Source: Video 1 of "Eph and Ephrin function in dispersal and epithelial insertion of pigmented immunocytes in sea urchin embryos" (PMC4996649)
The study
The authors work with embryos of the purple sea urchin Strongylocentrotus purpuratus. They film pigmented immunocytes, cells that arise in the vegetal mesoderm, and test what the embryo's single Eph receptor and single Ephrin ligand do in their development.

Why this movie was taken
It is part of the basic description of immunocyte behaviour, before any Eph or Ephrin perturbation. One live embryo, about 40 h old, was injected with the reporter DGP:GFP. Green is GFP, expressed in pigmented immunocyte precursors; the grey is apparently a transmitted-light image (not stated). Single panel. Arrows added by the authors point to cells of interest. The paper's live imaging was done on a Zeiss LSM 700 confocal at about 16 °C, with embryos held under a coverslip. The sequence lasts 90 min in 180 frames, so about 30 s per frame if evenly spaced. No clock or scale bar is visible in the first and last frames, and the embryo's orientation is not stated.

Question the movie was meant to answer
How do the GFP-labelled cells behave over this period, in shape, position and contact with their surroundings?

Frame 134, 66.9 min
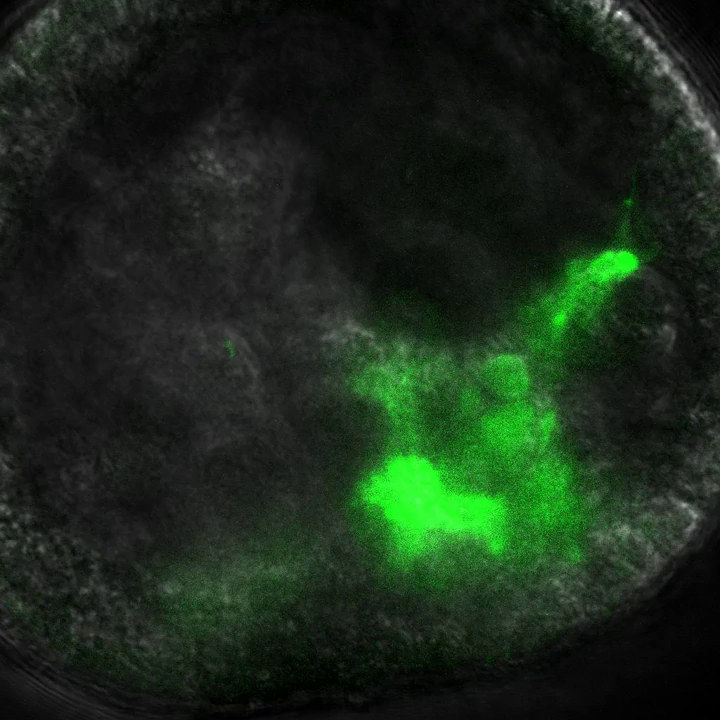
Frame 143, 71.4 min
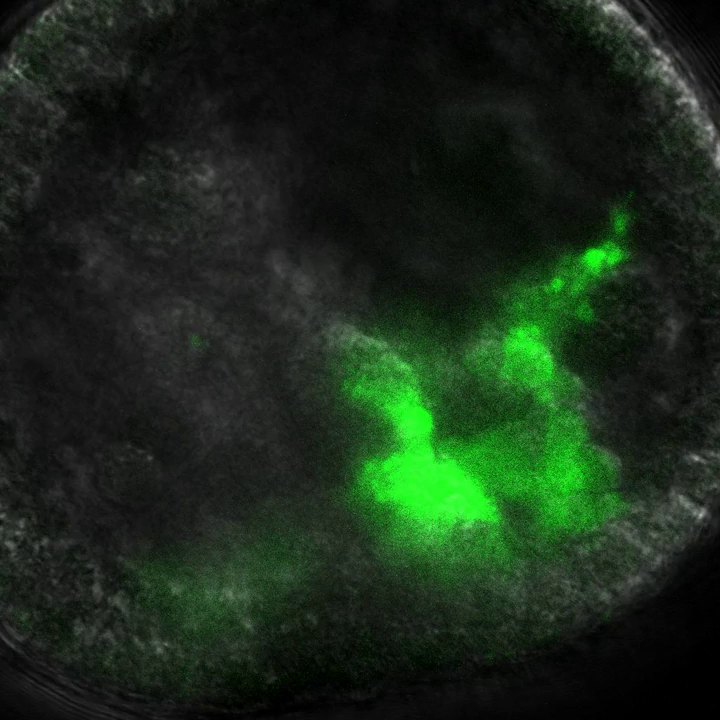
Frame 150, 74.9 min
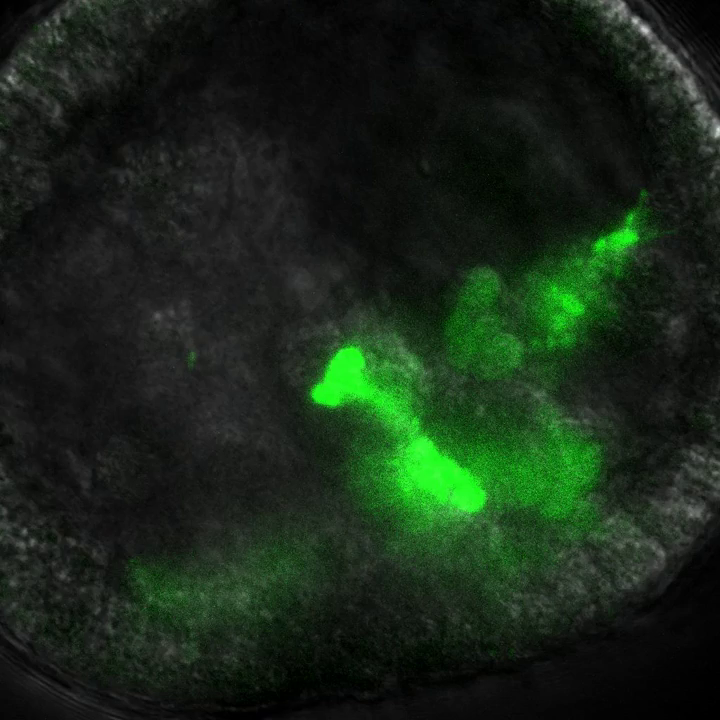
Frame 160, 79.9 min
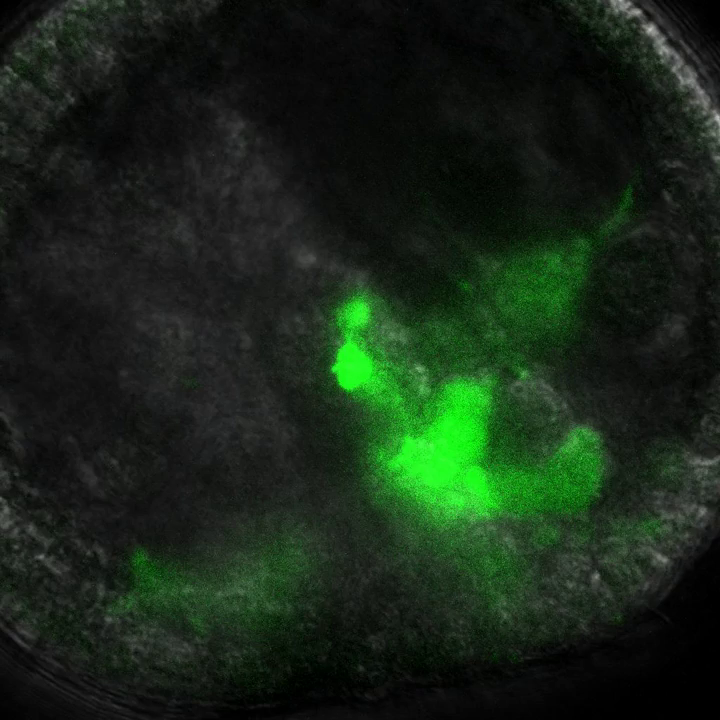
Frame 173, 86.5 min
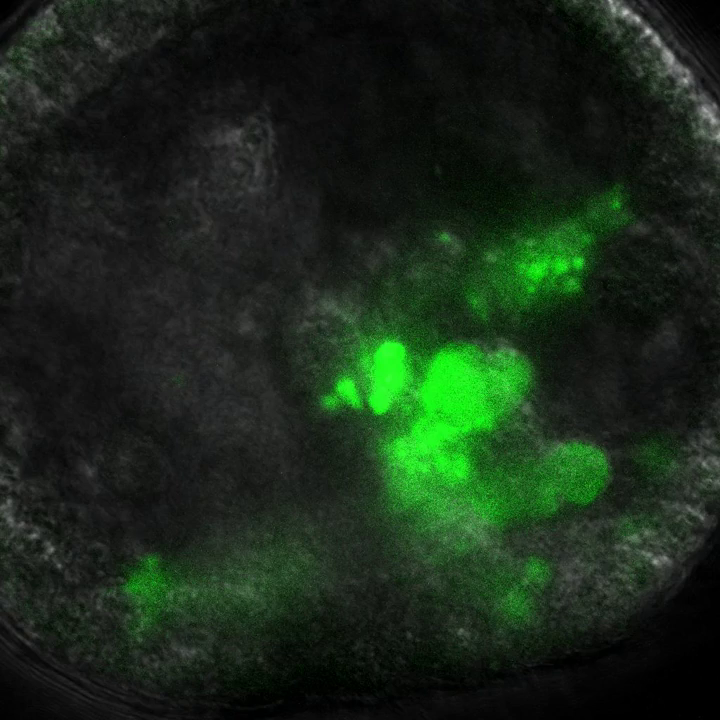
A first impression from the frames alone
Protrusion style shifts from small knobs and spikes to large smooth lobes late in the movie. In the first 25 min the central cells carry many small knobs and thin processes. From about 65 min large smooth spheres, domes and rounded heads become prominent near several precursors, including the blurred precursor's bulb at 82-87 min. Spikes still occur, so this is a shift in balance. It may be a developmental change, a response to crowding, or a stress response to light and coverslip compression. The last matters because this movie is used as the unperturbed baseline. Different cells are in focus early and late, which could bias the impression.

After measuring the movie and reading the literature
Large smooth lobes join small knobs late
In the last 25 minutes of a 90-minute film of one sea urchin embryo, large smooth rounded lobes appear at four places in a cluster of labelled immune-cell precursors, but small knobs continue and only one cell could be compared early and late, so a general change of protrusion style is not shown.

The strongest test, the same cells scored early and late in three dimensions, cannot be run on this single-plane film, and the one body that could be followed, the bright neighbour, does not show the claimed change in outline. What remains is narrower.

The film follows about five GFP-labelled immunocyte precursors as they loosen from a cluster and one lies at the body wall. From about frame 131 large smooth lobes appear at four sites: spheres behind the wall-side cell, a column with a rounded head on the bright neighbour, a bulb on the dim right-hand cell, and a smaller head at upper left. Two of the four can be assigned to a cell. The best-focused have edges as sharp as the small early knobs, so blur does not explain their smoothness; others are softer.

The shift in balance is not supported. Small sharp arcs rise mid-film and return to their starting value. The bright neighbour's fine roughness does not decline. An unfiltered count of large arcs is flat. A filtered count rises from 20-40% to about 70% of frames, but depends on the cut-off and is inflated by one cell's blunt end. Rounded ends also occur at 20-38 min, so there is no clean onset. The knobby round cell leaves the plane around frames 50-58, so early and late views sample partly different cells.

The likeliest reading, at about 0.4, is that a few precursors make bleb-like lobes while small knobs persist. That they are blebs, and that they accompany departure, is untested. Light or coverslip stress is possible: confinement enlarges blebs in zebrafish progenitors, and these embryos were trapped under glass. Stable fluorescence and continuing activity argue only mildly against damage. Age and imaging time cannot be separated in one embryo.

None of five other movies shows an immunocyte with such domes. Video 4 goes from spikes to broad arms, but these are flat and ruffled, with filopodia, as the authors say of insertion. None is a true replicate. The paper passages read, and Figures 1, 3 and 4, do not mention large lobes; Figures 2 and 5 and the figure supplements were not opened and by caption concern other experiments. Large blebs and changes of protrusion type are well known elsewhere. What is left as new is one embryo's example. Its use is as a caution about this baseline film, pending a membrane marker, 3D scoring and delayed-start controls.

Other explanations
1) Stress from laser light or coverslip, about 0.25. For: embryos were trapped under a coverslip; phototoxicity is a known hazard in urchin imaging (PMC9521734); confinement enlarges blebs at the expense of lamellipodia and filopodia in zebrafish progenitors (PMC4328143). Against: summed green 8.14 in frame 1, 8.24 in frame 175, stable wall texture, cells stay active, small knobs persist, embryos could be kept 6-8 h, no such lobes in the other 90 min films, though in older cells. Light dose and compression are unknown; no control exists.
2) Focus and sampling of different cells as the whole account, about 0.2. For: single plane, the knobby round cell leaves it, threshold-dependent counts, the bottom image strip shifts up to 40 px sideways (weakly constrained). Against: sharp edges of some lobes, and B is apparently in view throughout.
3) Change with embryo age in all precursors, about 0.1. Against: the wall-side cell shows small knobs while neighbours show lobes; no fall in small arcs.
4) Insertion lamellipodia as in Video 4, or crowding, about 0.05 together. Lobes here are round and lie in the interior cluster; crowding cannot be tested with a mosaic label.

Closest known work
Nearest opened: PMC4328143 (passages), zebrafish progenitors; confinement gives larger blebs, with more blebs at the expense of lamellipodia and filopodia. Same: large round protrusions in embryonic cells. Differs: markers, counts and controlled confinement; no loss of small protrusions measured here.
PMC10110502 (opened by passages): zebrafish germ cells change bleb number and size with the surrounding tissue. Differs in animal, cell type and evidence.
PMC4996649 (source, opened by passages): same movie; spikes and lamellipodia described, large lobes not mentioned in the passages read.
PMC9521734 (opened by passages): urchin imaging methods, phototoxicity warning.
PMC5155528 (not opened, abstract opening only): pseudopods in temnopleurid blastomeres.
Left as new: only that large smooth lobes occur in DGP:GFP precursors of 1 S. purpuratus embryo. Older pigment-cell film studies (Gibson and Burke; Gustafson and Wolpert) are remembered leads and were not checked, and may already describe it.

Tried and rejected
Granulometry by opening returned no output. An unfiltered circle-arc counter gave no trend. A sharpness-filtered counter rose late, but is threshold-dependent and contaminated by outlines and one cell's blunt end. Embryo flattening could not be measured: edge positions jumped between structures and strip registration was unstable. Bleb growth rate and counts per cell were not attempted, since cells overlap and green is clipped. Five searches for pigment-cell, mesenchyme or germ-cell protrusions in urchins found no direct report. My earlier reading that lobes begin at 65 min was narrowed, because rounded ends occur earlier.

